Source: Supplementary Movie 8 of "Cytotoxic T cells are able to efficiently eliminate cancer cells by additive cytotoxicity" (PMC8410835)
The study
The authors film cytotoxic T lymphocytes (CTL) meeting tumour cells, in 3D culture and in living mice, and use reporters in the tumour cells to ask what individual contacts do to them.

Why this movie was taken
It is intravital multiphoton microscopy through a skin window of an anaesthetised mouse, in a region where B16F10/OVA mouse melanoma cells invade the dermis. Activated OT1 CTL, which recognise the OVA peptide, were injected intravenously. A title card comes first. Upper panel: H2B-mCherry tumour nuclei red, GCaMP6s (calcium sensor in tumour cells) cyan, CTL (dsRed2) green, collagen (second harmonic) blue by the card; the written legend instead says collagen red and perfused vessels blue. Lower panel: same field, CTL green and GCaMP6s on a heat scale (dark blue/purple low, yellow/white high). Any circles are the authors' marks for calcium signals. Methods give one frame per 10-15 s; the clock (h:min:s) ends at 02:17:20. Field about 160 x 120 µm; scale bar 30 µm.

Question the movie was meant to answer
How do CTL behave around invading tumour cells, and does tumour-cell calcium change, where and when relative to CTL contact?

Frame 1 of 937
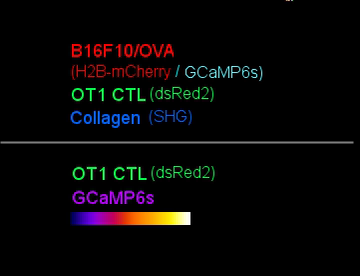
The system is a killing encounter in living skin: B16F10/OVA melanoma cells invade the collagen-rich dermis, and OT1 CTL, delivered through the blood, must leave vessels, crawl through the matrix and find them. The OT1 receptor recognises an OVA peptide presented on the tumour cell's MHC class I. In other work, that recognition halts the CTL, builds a synapse and releases perforin and granzymes. Perforin pores let extracellular calcium rush into the target, usually for seconds to a few minutes before membrane repair reseals it, so a single hit may be survived and several may have to add up.

GCaMP6s sits in the tumour cells, so it reports the target's calcium, not the CTL's own activation. A brief rise beginning at a CTL contact would fit perforin damage, but spontaneous or mechanically evoked signalling could also raise calcium, so timing and place matter. H2B-mCherry marks tumour nuclei, whose condensation or fragmentation would reveal death; dsRed2 tracks the CTL, and second harmonic generation shows collagen.

No tissue is visible yet: this frame is the title card assigning the markers and the calcium scale, so the starting calcium level, CTL density and any existing contacts are still unknown.

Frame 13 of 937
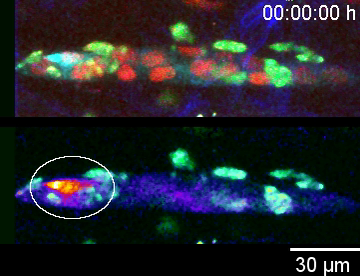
The melanoma cells are invading collectively, as a multinucleated-looking strand of tightly packed cells roughly 15-20 µm wide, and OT1 CTL have already reached it. Around ten CTL lie along its flanks or overlap it, several stretched parallel to its edge. They are probably crawling along the tumour-stroma border, though one still frame cannot show movement.

One tumour cell at an end of the strand already has high GCaMP6s signal, while the rest stay near the low end of the scale. CTL sit on several sides of this cell, which fits calcium entering through perforin pores. The rise began before the recording, however, so its timing relative to contact is unknown, and spontaneous signalling remains possible. Its confinement argues against a calcium wave shared through the strand at this moment.

Elsewhere, CTL clustered against the strand have no comparable signal beside them, so apposition alone does not guarantee a calcium rise. Most H2B-mCherry nuclei look rounded and intact, with no obvious fragmentation.

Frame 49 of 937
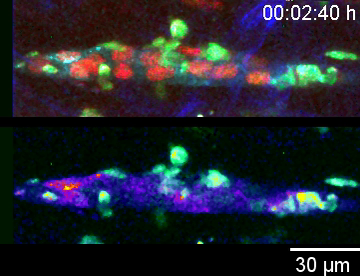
The melanoma cell at the strand's end clears its calcium load and then takes on another. Its GCaMP6s signal stays high for about 10 s, falls close to the strand's baseline by 30-40 s, is high again from 1:20, strongest at 1:40, and is fading at 2:40. This recovery shows that calcium pumping still works and argues against permanent membrane rupture. Perforin pores that are resealed and then followed by a second hit would fit, but so would spontaneous calcium oscillation. CTL shift along its edge during both rises, so the trigger cannot be assigned to one of them. A small immobile body beside it, only about 5 µm long and 2 µm wide, is probably a CTL fragment and not an attacking CTL.

Elsewhere, CTL do crawl along the strand, as suspected earlier: one cluster advances roughly 15 µm, about 5 µm/min, changing shape without settling. High-scale patches inside CTL bodies, including one CTL off the strand, are probably channel overlap rather than tumour calcium. The signalling cell's nucleus shows no clear fragmentation, so it has so far survived both rises.

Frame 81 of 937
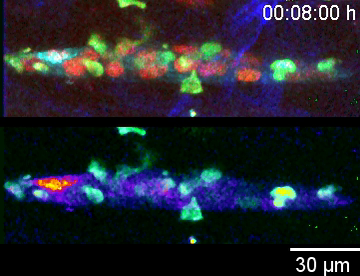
The end melanoma cell and its inner neighbour now load calcium in turn. The neighbour lights up together with the end cell at 3:00 and on its own at 4:00, when a CTL lies against its border. By 4:20 that signal has faded while the end cell is high. Both are low at 5:00, both are high at 5:40, both fall again by 6:00, and the end cell fills once more at 8:00. Highs therefore come about 1-3 min apart in two adjacent cells. A perforin hit on the neighbour by the touching CTL fits, but the shared cycling also suits intrinsic oscillation or signals passing between neighbours. Other CTL reach the strand's tip by 7:20, before the latest high. The nuclei show no clear fragmentation at the troughs, so these loads are still sublethal.

Elsewhere, CTL contacts differ in duration without a comparable sustained rise in the tumour cells. A CTL cluster near the opposite end compacts by 4:40 and stays put. Mid-strand, a CTL overlapping tumour nuclei appears to emerge at the border by 7:20 and fans outward, its narrow tip still touching the strand, probably its trailing end. In the stroma, a round CTL elongates and crawls off at roughly 7 µm/min, so rounding was a pause, not death.

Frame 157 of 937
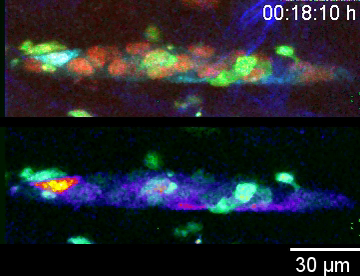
A melanoma cell near the opposite end of the strand now takes a brief calcium load and clears it. Its GCaMP6s signal is low at 14:00, high at 14:10 and 14:20, and near baseline by 14:30. One CTL had settled nearby and stays in almost the same place through 18:10. A perforin hit followed by resealing could do this, though the brightest region lies several micrometres from the CTL body and the strand's tip also lights up. B16 cells without CTL in mouse liver also show spontaneous influxes shorter than 30 s (PMC7681101), so this one may be spontaneous, perhaps spreading along a slender cell or between neighbours.

The first melanoma cell holds calcium much longer: it is high from about 10:00 to 12:20, while CTL are pressed along its flank. It drops by 14:10, with its nucleus still intact, then refills within 20 s without an obvious new CTL arrival. It is high again at 18:10, with a CTL stretched along its flank. The long load fits repeated hits under sustained contact, whereas the quick refill suits intrinsic oscillation equally well.

The earlier compact CTL cluster proved temporary: by 12:00 it had left its site, and its members probably separated.

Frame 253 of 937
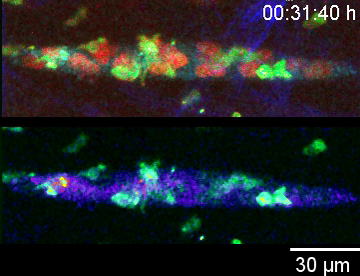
The melanoma cell near the opposite end takes a second strong, brief calcium load, this time with a CTL at its border. GCaMP6s is only faintly raised there at 18:10, a narrow streak lights up along the border at 18:40, starting where CTL lie, and by 18:50 its brightest part has shifted several micrometres away from them. By 19:00 it is near baseline while a CTL still straddles the border. Local perforin entry, spread along the cell and fast clearance fit well, but this cell had also flared about 4 min earlier with the CTL several micrometres away.

The melanoma cell at the other end keeps cycling. Its signal dips at 18:50, is high at 21:00 and 23:40, dips near 25:00, is high again by 27:00, then breaks into weaker patches by 29:00. The long CTL along its flank has moved off by 23:40 while calcium is high, so that contact was not needed to keep it high. The nucleus shows no clear fragmentation.

Mid-strand tumour cells also show a modest patchy rise around 26:00-29:00, mostly gone by 31:40. At 26:20, two spots a few micrometres wide light up at the strand's border, one next to a CTL cluster, and both are gone by 29:00. Such confinement suggests local calcium entry or signal in a thin process.

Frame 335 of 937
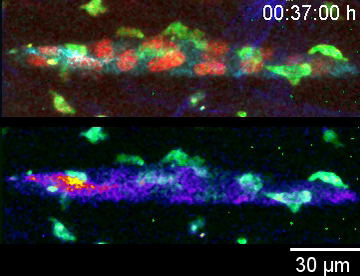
The melanoma cell next to the end cell takes a calcium load that follows CTL arrival. A CTL reaches its flank between 35:20 and 35:40, when GCaMP6s is only modestly raised, and by 36:00 the signal beneath and beside the CTL is strong, staying so until 37:00. That lasts longer than the spontaneous influxes of under 30 s reported for B16 cells in mouse liver (PMC7681101), so a fresh perforin hit fits well, though this neighbourhood had also cycled without new contact. The nucleus there is partly obscured, with no clear fragmentation. The end cell itself is high at 33:10, falls by 34:00, refills by 34:20 and weakens by 34:40, so highs can come only about a minute apart.

A CTL crawling along the mid-strand border arrives as another load develops. A faint rise lies at the border ahead of it at 32:40, is brighter at 33:00 when its front touches, enlarges beneath it at 33:40 and largely clears by 34:00, while the CTL stays. Local pore entry and resealing fit the peak, but the faint start came before visible contact. Another border spot appears at 34:10-34:40, several micrometres from the nearest CTL body, so its trigger is less certain.

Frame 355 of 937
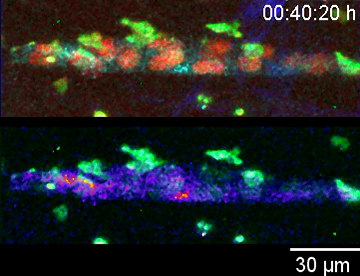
The two melanoma cells at the strand's end still clear and regain calcium quickly, so both are still pumping it out. The second cell's GCaMP6s signal is almost gone by 37:20 with the CTL still on top; the first peaks at 38:00 and falls by 38:40. Another CTL crawls over mid-strand nuclei toward them at roughly 8 µm/min, and calcium is up in both by 39:20, as it nears the resident CTL. This fits new perforin hits, but the earlier cycling makes coincidence equally possible.

Mid-strand, a tumour cell gains confined calcium at the border opposite the CTL cluster, faint at 40:00 and strong at 40:20. With no CTL body visible there, spontaneous signalling, or a CTL outside the imaged depth, may explain it.

The cluster itself exchanges members: one CTL detaches by 38:40 and another joins from the stroma by 40:00. Tumour nuclei show no clear fragmentation. One small stromal CTL separates into rounded pieces, possibly dying.

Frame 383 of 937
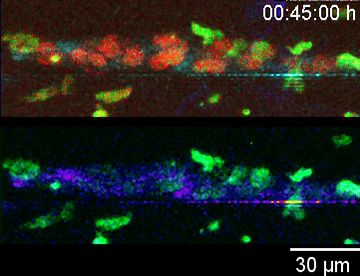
The melanoma cells now show calcium loading that outlasts or precedes overlying CTL contact. One or two CTL, probably those last seen above the second cell, move along the strand by 41:20. They separate by 42:40; one enters the stroma while the other crosses the strand at roughly 12 µm/min. The second cell still reloads at 43:20 and falls by 44:00 without a CTL body above it. This weakens the earlier case for a fresh hit there, although a flanking CTL or one outside the imaged depth could contribute.

The mid-strand calcium site stays active, with varying strength, for minutes before the crossing CTL reaches it at 43:00. The CTL slides off along the border within about a minute, so it did not start that rise, though it could have added to it.

At 45:00 calcium looks low throughout, but weaker GCaMP6s detection may contribute, and the bright streak is a scan artefact. Tumour nuclei remain without clear fragmentation. The broken-up stromal CTL does not resume crawling, consistent with death.

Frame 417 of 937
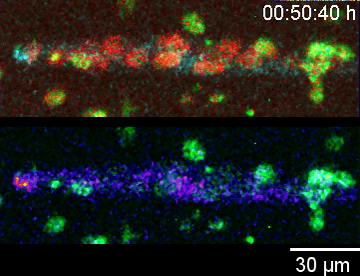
The tip melanoma cell takes a strong calcium load just after a CTL arrives, then cycles without needing it. A CTL settles over the tip from 44:00; at 45:20 a focus lights up at the cell's outer end, and by 45:40-46:20 GCaMP6s is high there and in a band reaching its neighbour. It falls sharply by 46:40. A perforin hit with spread between neighbours fits, as does one shared trigger. The tip then gives further highs around 47:20, 48:00 and 49:20, is low at 48:40 and 49:40, and partly rises at 50:40 with no CTL body over it, so overlying contact is not necessary and intrinsic oscillation stays in play.

This repeatedly loaded cell is also advancing. Its nucleus has moved roughly 14 µm along the strand since the start, past a dimmer tumour nucleus, and now leads. Its nucleus shows no clear fragmentation, so these loads have not stopped invasion.

At the opposite end, CTL converge on the strand: one bends in from the stroma, another leaves the mid-strand border at roughly 10 µm/min, and by 50:40 they form a crowded cluster with a tail into the stroma. No comparable sustained rise appears beside them, though they hide tumour cells beneath; bright spots inside their bodies may be channel overlap.

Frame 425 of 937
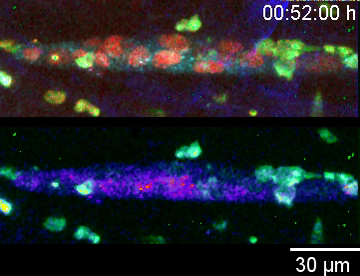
The CTL crowd breaks up instead of forming a lasting attack on one target. By 51:20 its stromal tail has separated. By 52:00 one group has its leading edge about 7 µm closer to mid-strand, roughly 10 µm/min, and meets a CTL already there. A thin process, probably a stretched uropod, trails back toward the others. Their departure uncovers tumour tissue hidden before: a dim nucleus without clear fragmentation and low GCaMP6s, so crowding left no sustained calcium load there.

The tip melanoma cell and its inner neighbour are high together at 51:00 without a CTL body over either. The tip cell clears to a small focus by 51:20 and near baseline by 52:00, even as a CTL comes up against the tip. Arrival alone did not trigger a rise, and the joint high favours coupling between neighbours, a shared trigger or contact outside the imaged depth. Mid-strand, small calcium foci appear away from visible CTL bodies, favouring spontaneous signalling or contacts outside the imaged depth; the broader brightening partly reflects better detection after 50:40.

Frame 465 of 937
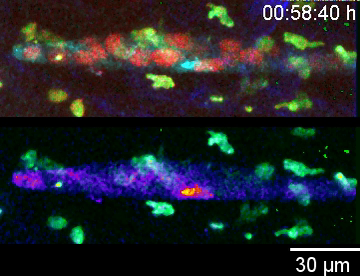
A mid-strand melanoma cell gives one of the closer matches yet between CTL contact and calcium entry, but it also loads without the CTL. A CTL leaves the dispersing crowd and crawls along the strand at about 15 µm/min. It is beside this cell by 56:20, and at 56:40 GCaMP6s flares at their interface, over faint activity already present there since 52:00. The flare is gone by 57:00, before the CTL moves off, which fits local perforin entry and quick resealing. A larger rise at 58:20-58:40 has no CTL body over it, so it could be a delayed response, contact outside the imaged depth or spontaneous signalling.

Near the tip, both melanoma cells load again. The tip cell rises by 53:20 and is strongest at 56:00-56:20; its neighbour is high along its border from 55:20 to 57:20, mostly without overlying CTL. Both fall by 58:40, as CTL gather on that flank, so accumulation does not track calcium there. Tumour nuclei show no clear fragmentation: these loads remain sublethal.

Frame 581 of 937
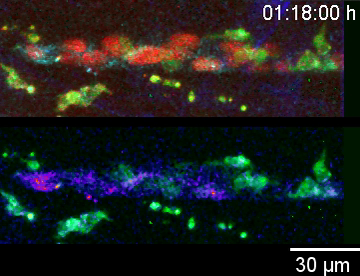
The mid-strand melanoma cell keeps loading calcium, sometimes with CTL contact and sometimes without. The closest match begins at 1:09:40: a CTL reaches the cell's edge, having been clear of it at 1:09:20, and GCaMP6s jumps at once, stays high against the CTL until 1:11:00 and falls by 1:11:20 as the CTL pulls out into the stroma. A load of about 80 s exceeds the under 30 s spontaneous influxes reported for B16 cells in mouse liver (PMC7681101), so perforin entry and resealing fit well. The same cell is also high at 1:02:00, 1:07:00 and 1:08:00-1:08:20 with no CTL body over it, so intrinsic oscillation or contact outside the imaged depth remains possible. Its nucleus stays intact, so the loads are still sublethal.

The tip cell flares at 59:40-1:00:20 and again around 1:04:40 and 1:06:00, is lower at 1:14:40 and partly refills by 1:18:00. The patchier strand then may partly reflect weaker detection.

The clearest damage is in the CTL themselves. One stromal CTL, elongated at 58:40, splits by 1:02:00 and becomes a row of rounded pieces by 1:08:20 that never resumes crawling, probably apoptosis. Another beside the tip also leaves small bodies. Elsewhere, CTL keep crawling and exchanging contacts.

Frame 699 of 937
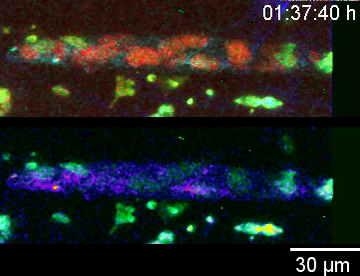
The mid-strand melanoma cell cycles calcium repeatedly, mostly without a visible CTL. Its GCaMP6s highs come every few minutes, including 1:18:20, 1:20:20, 1:23:20, 1:26:00-1:26:20, 1:32:20 and 1:36:20, with only some near a CTL. Spontaneous oscillation is the simpler reading, although contact outside the imaged depth cannot be excluded.

Near the tip, calcium both leads and follows CTL. The tip cell's neighbour flares at 1:18:40, while a CTL on the stromal side is still several micrometres away; that CTL reaches and overlies it by 1:20:00, too late to have started the rise. A CTL then moves onto the tip cell's edge by 1:21:40, the tip cell flares beside it at 1:22:00 and has cleared by 1:23:00 while a CTL remains near. That order fits a perforin hit and resealing. The tip cell also rises at 1:25:40, and later highs are weaker.

One focus at the tip cell's inner border persists in almost the same place, under 3 µm across, so it is probably a fragment left from the earlier small body and not calcium. By 1:24 the dim tumour nucleus beside it can no longer be told apart from its neighbours, so its fate is unknown. Other tumour nuclei remain intact, and the rounded CTL fragments stay immobile. At the opposite end, CTL regroup and then disperse.

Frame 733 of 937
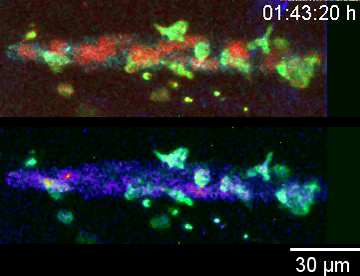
A mid-strand melanoma cell starts a calcium rise before a CTL reaches it, then peaks against that CTL. GCaMP6s begins to climb at 1:39:40 and is clearly high at 1:40:00, while the nearest CTL is still in the stroma several micrometres from the strand. The CTL reaches the border by 1:40:40-1:41:00, the signal is strongest at 1:41:20 where the CTL's front enters, and it has mostly fallen by 1:42:00 as the same CTL crosses the cell. The start fits the cell's own cycling; added perforin entry at contact could explain the late peak, or the overlap may be coincidence.

The tip cell peaks around 1:39:00-1:39:20 beneath a CTL already present at 1:38:40, then weakens as the nucleus is uncovered. The small persistent focus at its border is lost from view by 1:40:20, which fits a shrinking fragment.

More CTL then reach the strand from both flanks, one at roughly 7 µm/min. They cover several nuclei and gather again at the opposite end, yet no widespread calcium rise follows by 1:43:20. Tumour nuclei that remain visible show no clear fragmentation.

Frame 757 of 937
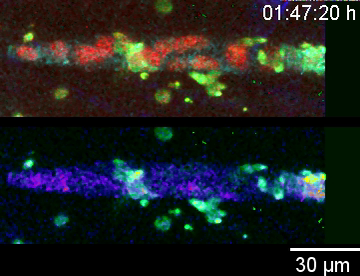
The CTL swarm the strand and disperse again within minutes without leaving a sustained calcium load in the melanoma cells they covered. A CTL enters mid-strand from the stroma and joins others in a compact cluster from 1:44:40 to 1:46:00. The cluster's bright patches lie within CTL bodies, so channel overlap may contribute, although local perforin entry underneath cannot be excluded. By 1:47:20 CTL have left in different directions, one into the stroma. The uncovered nuclei are intact and GCaMP6s there is mostly low, with a small focus remaining. Another CTL had already left the opposite flank at roughly 10 µm/min, briefly trailing a thin tail, probably its uropod.

At the tip, a CTL crawls from the second melanoma cell to the strand's end by 1:45:20. Calcium is moderately raised behind it, then weakens as it leaves by 1:46:40. A sublethal hit fits, but so does the ongoing cycling.

CTL compact again at the opposite end, where bright patches overlap their bodies and leave the tumour calcium beneath unresolved.

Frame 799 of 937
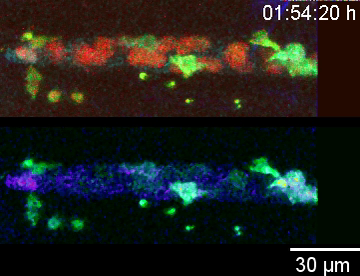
The mid-strand melanoma cell loads calcium again without visible CTL contact. Elongated GCaMP6s foci appear along its border at 1:48:40, clear by 1:49:40 and return at 1:50:40, with no CTL body over them. A CTL covers that region by 1:53:20, after the highs, so its arrival cannot have started them. Intrinsic oscillation, delayed responses or contact outside the imaged depth remain possible.

The tip cell gives a closer match to contact, and the order is visible. A CTL waits at its flank at 1:52:00-1:52:20 while calcium is low. As it crosses the cell at 1:53:00-1:53:20, GCaMP6s flares at its edge, and by 1:53:40 the CTL has come out into the stroma on the other side while calcium is low again. A brief perforin hit during the crossing fits, though the same cell also brightened moderately at 1:51:20 with no CTL body over it. The nucleus shows no clear fragmentation.

CTL at the opposite end stay clustered while exchanging members: one leaves for the stroma by 1:49:40, and others join from both flanks by 1:53:20. A rounded stromal CTL elongates, crawls at roughly 10 µm/min and rounds again, another reversible pause.

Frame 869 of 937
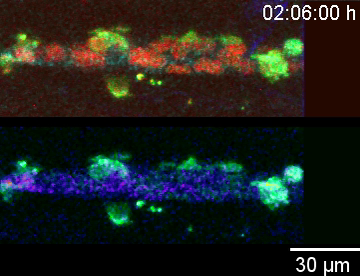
The mid-strand melanoma cells load calcium both before and during CTL contact. GCaMP6s flashes between their nuclei at 1:59:00 and, more strongly, at 1:59:40-2:00:00, while a CTL is still at the opposite border about 5 µm away; it clears by 2:01:00 as that CTL moves over the site. A second, separate load appears at a CTL's edge at 2:02:40, several micrometres along the strand, and is nearly gone by 2:03:00 while CTL remain. Perforin entry and resealing fit the second, whereas the first preceded visible overlap and may be spontaneous.

The tip cell holds calcium from about 1:56:00 to 1:57:40 with CTL over and beside it, weakens by 1:58:00 as they shift to its outer edge and is low by 1:58:20. A load lasting over a minute under contact fits repeated hits better than one brief spontaneous influx, but cannot prove them. Visible tumour nuclei still show no clear fragmentation.

At the opposite end the CTL cluster strings out into the stroma, then loosens to fewer bodies. A rounded stromal CTL elongates and probably crawls off at roughly 10 µm/min. The immobile CTL fragments dim, perhaps through clearance or focus drift.

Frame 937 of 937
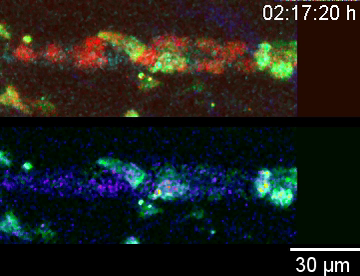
The melanoma strand ends the recording at low calcium, but its tip cell first takes two more strong loads. The first, at 2:07:00-2:07:40, spreads along the tip cell's border with a CTL pressed against it from the stroma and another at its outer end; the signal drops to baseline at 2:08:00, just after the stromal CTL pulls away. That fits perforin entry and resealing. After a shorter rise at 2:08:20, the second strong load, at 2:09:20-2:09:40, has no crawling CTL over the nucleus, so contact again is not always visible. Only small border foci follow, at 2:12:40 and 2:14:00.

Mid-strand, CTL hug one flank until 2:11:40, then move over the tumour cells by 2:15:20, with no clear flare beside them. A stromal CTL crawls to the opposite border at roughly 9 µm/min. At 2:17:20 a CTL over mid-strand nuclei, probably one from that flank, carries a small bright focus that could be fresh perforin entry or channel overlap. CTL at the opposite end stay clustered but keep rearranging; bright patches within them leave the tumour calcium unresolved.

Over more than two hours, some rises matched contact, but many contacts had none and some rises had no visible CTL. The visible tumour nuclei remain without clear fragmentation, so any hits were too weak or too widely spaced to kill these cells within the recording.

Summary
OT1 CTL patrol an invading melanoma strand, where recognition of OVA could trigger perforin release and calcium entry into tumour cells. CTL had already reached the strand when imaging began. They crawled along and across it at about 5-15 µm/min, paused, clustered and separated, mostly exchanging contacts within minutes.

The melanoma cell at one end repeatedly loaded and cleared calcium, with highs about 1-3 min apart, and its inner neighbour joined from 3:00-4:00. The end cell also moved roughly 14 µm and led the strand by about 50:00. A cell near the opposite end flared for under 30 s at 14:10 and 18:40. Mid-strand cells cycled too, with CTL at 56:40 and 1:09:40-1:11:00, and without a visible CTL at 40:20, 1:08:20 and many times from 1:18 to 1:37. Recovery shows that these cells could still restore low calcium, and fits resealing of any pores.

The tip cell loaded strongly at 2:07:00-2:07:40 and 2:09:20-2:09:40 before calcium settled. Visible tumour nuclei showed no clear fragmentation, though one dim nucleus near the tip was lost from view, so any hits appeared sublethal within this recording.

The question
The movie answers partly. It clearly shows motile CTL with mostly brief, serial contacts, and transient, often localized calcium rises in several tumour cells. The link to contact is unresolved. CTL arrival came just before or with a rise at 35:40-36:00, 45:20, 1:09:40, 1:22:00 and 1:53:00, and the signal then cleared, fitting perforin entry and resealing. Against a simple one-to-one link, rises occur without visible CTL at 43:20, 58:40 and 1:08:20, and those at 1:18:40 and 1:39:40 began before the CTL arrived. Over 37 CTL arrivals at the tip and mid-strand cells, the visible tumour signal rose no more than at random times, although signal under CTL could not be counted. In mouse liver, B16 cells without CTL show spontaneous influxes under 30 s, whereas CTL contact can give longer ones (PMC7681101). By that measure the roughly 60-80 s loads at 36:00 and 1:09:40 are better candidates for hits than the brief flashes. CTL outside the imaged depth and channel overlap limit both readings. Perforin itself is not imaged, and no non-cognate or perforin-deficient CTL are shown.

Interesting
First, the most calcium-active cell is also the one that advances to lead the strand. Repeated loads might come from CTL attack on an exposed cell, or from intrinsic signalling linked to migration; joint highs with its neighbour could mean gap-junction spread. I am confident of the activity and the advance, but unsure of their cause. Imaging without CTL, with perforin-deficient CTL, or with gap junctions blocked would separate these.

Second, some stromal CTL break into immobile rounded pieces, clearest from 58:40 to 1:08:20. This probably reflects apoptosis, perhaps from activation or phototoxicity; I am moderately confident of death, not of its cause. A caspase reporter in CTL, at different laser doses and with non-cognate CTL, would test this.

Third, CTL repeatedly gather at the end opposite the tip while exchanging members, and tissue uncovered by 52:00 had low calcium. Local chemokine, adhesion or matrix guidance could gather CTL without effective hits. I am confident of clustering, but its cause is a guess. Chemokine-receptor or integrin blockade, with a degranulation reporter, could test attraction and killing separately.

